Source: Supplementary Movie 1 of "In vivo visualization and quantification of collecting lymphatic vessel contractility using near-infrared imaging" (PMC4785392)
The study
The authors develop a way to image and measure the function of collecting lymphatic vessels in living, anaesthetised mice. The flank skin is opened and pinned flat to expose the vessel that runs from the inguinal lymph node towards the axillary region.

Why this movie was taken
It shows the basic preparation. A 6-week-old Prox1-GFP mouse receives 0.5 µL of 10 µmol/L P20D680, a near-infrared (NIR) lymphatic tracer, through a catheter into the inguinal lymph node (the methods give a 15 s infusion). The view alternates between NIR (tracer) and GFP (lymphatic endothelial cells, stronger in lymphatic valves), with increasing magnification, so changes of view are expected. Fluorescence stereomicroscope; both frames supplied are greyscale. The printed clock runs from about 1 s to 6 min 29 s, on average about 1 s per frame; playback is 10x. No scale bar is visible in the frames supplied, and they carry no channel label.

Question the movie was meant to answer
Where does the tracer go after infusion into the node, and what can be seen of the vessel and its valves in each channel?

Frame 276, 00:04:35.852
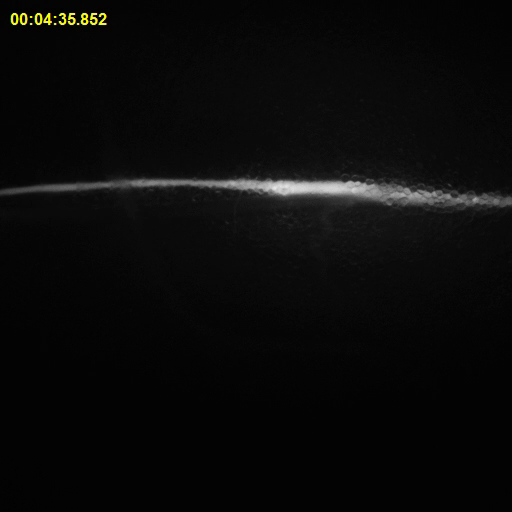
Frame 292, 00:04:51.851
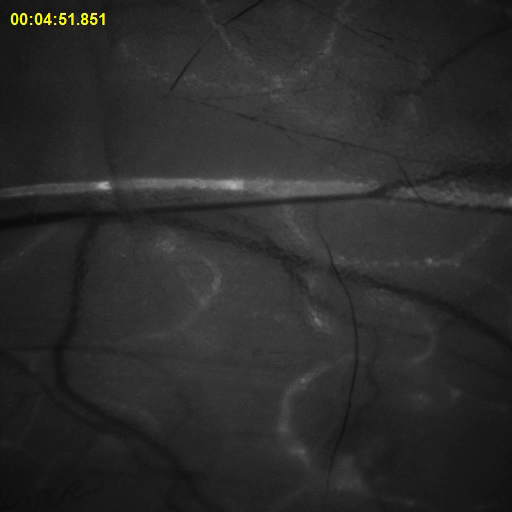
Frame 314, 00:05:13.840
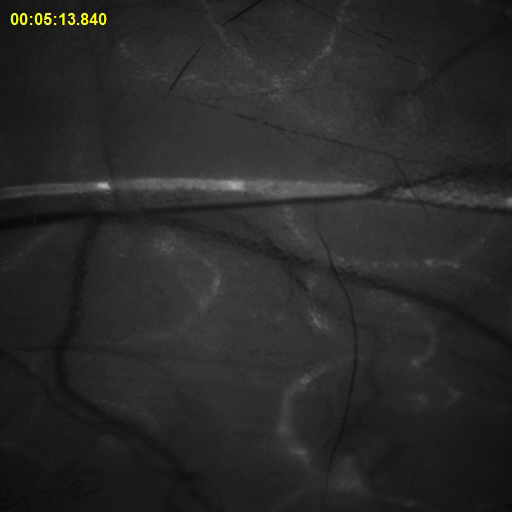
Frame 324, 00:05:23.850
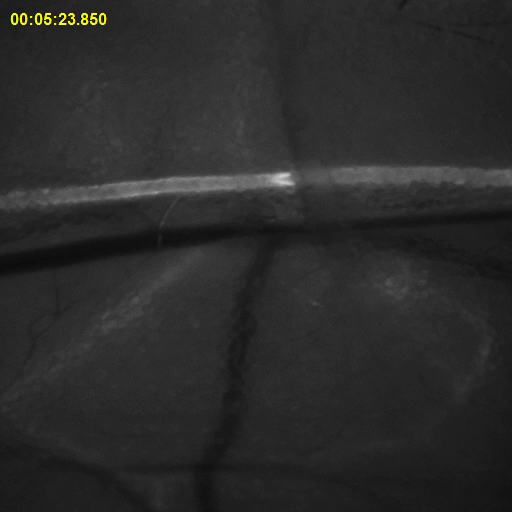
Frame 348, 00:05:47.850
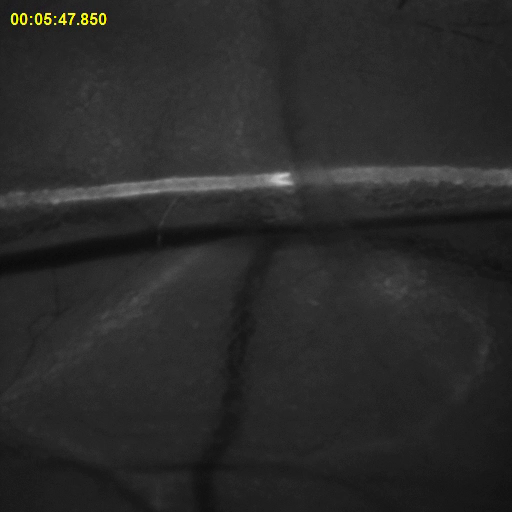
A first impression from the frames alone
The downstream (axillary) segment leads the upstream one by about 1 s, stroke after stroke. Seen: both segments keep one rhythm of about 5 s. The axillary segment narrows first in the tracer column (3:53-4:47 and 6:00-6:29) and in the Prox1-GFP wall (4:52-5:48), so the order holds across channels and magnifications. Known: contraction waves in lymphatic collectors can travel against flow, so the direction alone is not new. Inference: the stable one-fifth-cycle lag may be a functional gear. The axillary segment refills while the node-side one empties into it, and the valve is loaded only briefly. The node-side segment could instead fill and empty passively behind a closed valve, without a conducted wave.

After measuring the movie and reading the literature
Lymph vessel squeeze starts just beyond a valve
In one mouse lymph vessel, each squeeze appears first at a spot just beyond a valve and later on both sides of it, so the wall just after the valve tightens about a second before the stretch feeding it, but another movie from the same paper shows the opposite order.

A collecting lymphatic vessel pumps by squeezing its wall between one-way valves. The first reader saw that, around one valve in Movie 1, the axillary (downstream) side squeezes about a second before the node side. Close to the valve this is correct, in one vessel. In two tracer and two Prox1-GFP stretches, at two magnifications, the node side lags the leading spot by 1.0-1.2 s: 27 of 27 matched strokes at maximum and 26 of 26 at the narrowing edge. The matching favours that sign, but an unbiased phase fit agrees.

First, what counts against a wider claim. Movie 3, at about five frames a second, has the order reversed, node side earlier by about 0.35 s, in line with the paper's own upstream-first description. Movie 2 is mixed: before infusion the downstream side leads except at narrowing onset; after infusion no consistent order. So 0 of 2 usable movies repeat it in full. Nor does the axillary segment lead as a block: the earliest point is just beyond the valve, delay grows both ways, and in the closer views the far axillary end is as late as the node side. The lag is not constant either, shrinking from about 1.7 to 0.5 s during the first stretch. An earlier, shorter view has two early places.

What is seen is a timing map. A starting site at the valve edge with contraction spreading both ways would produce it, and I favour that at about even odds. Weakly coupled local oscillators could give the same map. Passive filling behind a closed valve fits less well, because delay also grows within each segment. Nothing here measures muscle activation or pumping, so both the cause and the proposed 'gear' are untested. Deciding needs calcium imaging at 20 frames/s or more, a scale, and a valve held open; none can be run on these files.

The source paper reports no direction, lag or starting site for this movie; Fig. 1 shows the preparation and stills, and the supplementary code treats one trace at a time. Downstream-first contraction is known: about 93% of mouse popliteal contractions in vivo, with valve areas proposed as pacemakers (PMC7600536). Left as new is the location of the earliest point in vivo in one inguinal-axillary vessel, and an apparently slow spread. Published waves travel at 7-10 mm/s; here 256 pixels take 1.5 s, near 1 mm/s or less if the vessel is 50-100 µm wide, which is assumed. That makes it a new case of a known kind, worth repeating before any general claim.

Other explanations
1. Weakly coupled local oscillators sharing one rhythm with a phase lag, no conducted wave (about 30%). For: slow apparent spread, drifting lag. Against: the same order in every stroke measured in this movie. Timing at 1 frame/s cannot separate it from the main reading.
2. Passive filling and emptying of the node-side segment behind a closed valve (about 12%). For: a small step at the valve is possible. Against: delay also grows within each segment and on the axillary side. Not directly tested.
3. Aliasing of a faster beat, which would reverse the order (<5%). Movies at 3-5 frames/s show 0.10-0.145 Hz, but in other recordings; this movie alone cannot exclude it.
4. Drift, focus, fat cover or tracer fading (<5%): these alter amplitude, but wall and tracer give one phase map.
A functional 'gear' is a claim about use, not a rival cause: not tested. The reversed order in Movie 3 and the drifting lag count against it.

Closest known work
PMC7600536 (opened), nearest: mouse popliteal vessels; in vivo contractions start downstream in 92.6±4.0%; valve areas proposed as favoured pacemakers; 7-8 mm/s. Same: downstream-first order, and a proposed origin at valves. Left as new: in one inguinal-axillary vessel the earliest point lies within the field, beside a valve, with delay on both sides and an apparently slow spread. They could not locate the starting site in vivo, and say inguinal-axillary vessels, with 'slower, sine-wave like' contractions, would need modified algorithms.
PMC12148206 (opened): rat mesenteric segments ex vivo, retrograde-biased; raised inflow pressure favours antegrade, raised outflow pressure retrograde; mid-segment origins rare; cites ~10 mm/s. If node infusion raises inflow pressure, this would predict the opposite order.
PMC12425481 (opened): usually a single initiation site in isolated vessels.
PMC10692214 (opened): model only.
PMC4785392: source, opened.

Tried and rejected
A curve fit misplaced the centre line in Movies 2 and 3; redone. In the redo, Movie 2 after infusion showed near-zero cross-correlation lag. Threshold width in Movie 3 gave an unstable lag (~3 s, r 0.5), because brightness differs across the valve; edge-based diameter gave r 0.83-0.99 and was kept. Folding strokes by a fixed period was too scattered in A, where lag drifts. GFP flux carried no usable rhythm; GFP width did. Earlier Movie 1 stretches neither confirm nor repeat the site, and fr 195-209 has two early places. Automatic scale matching disagreed with valve landmarks, so no absolute scale is claimed.

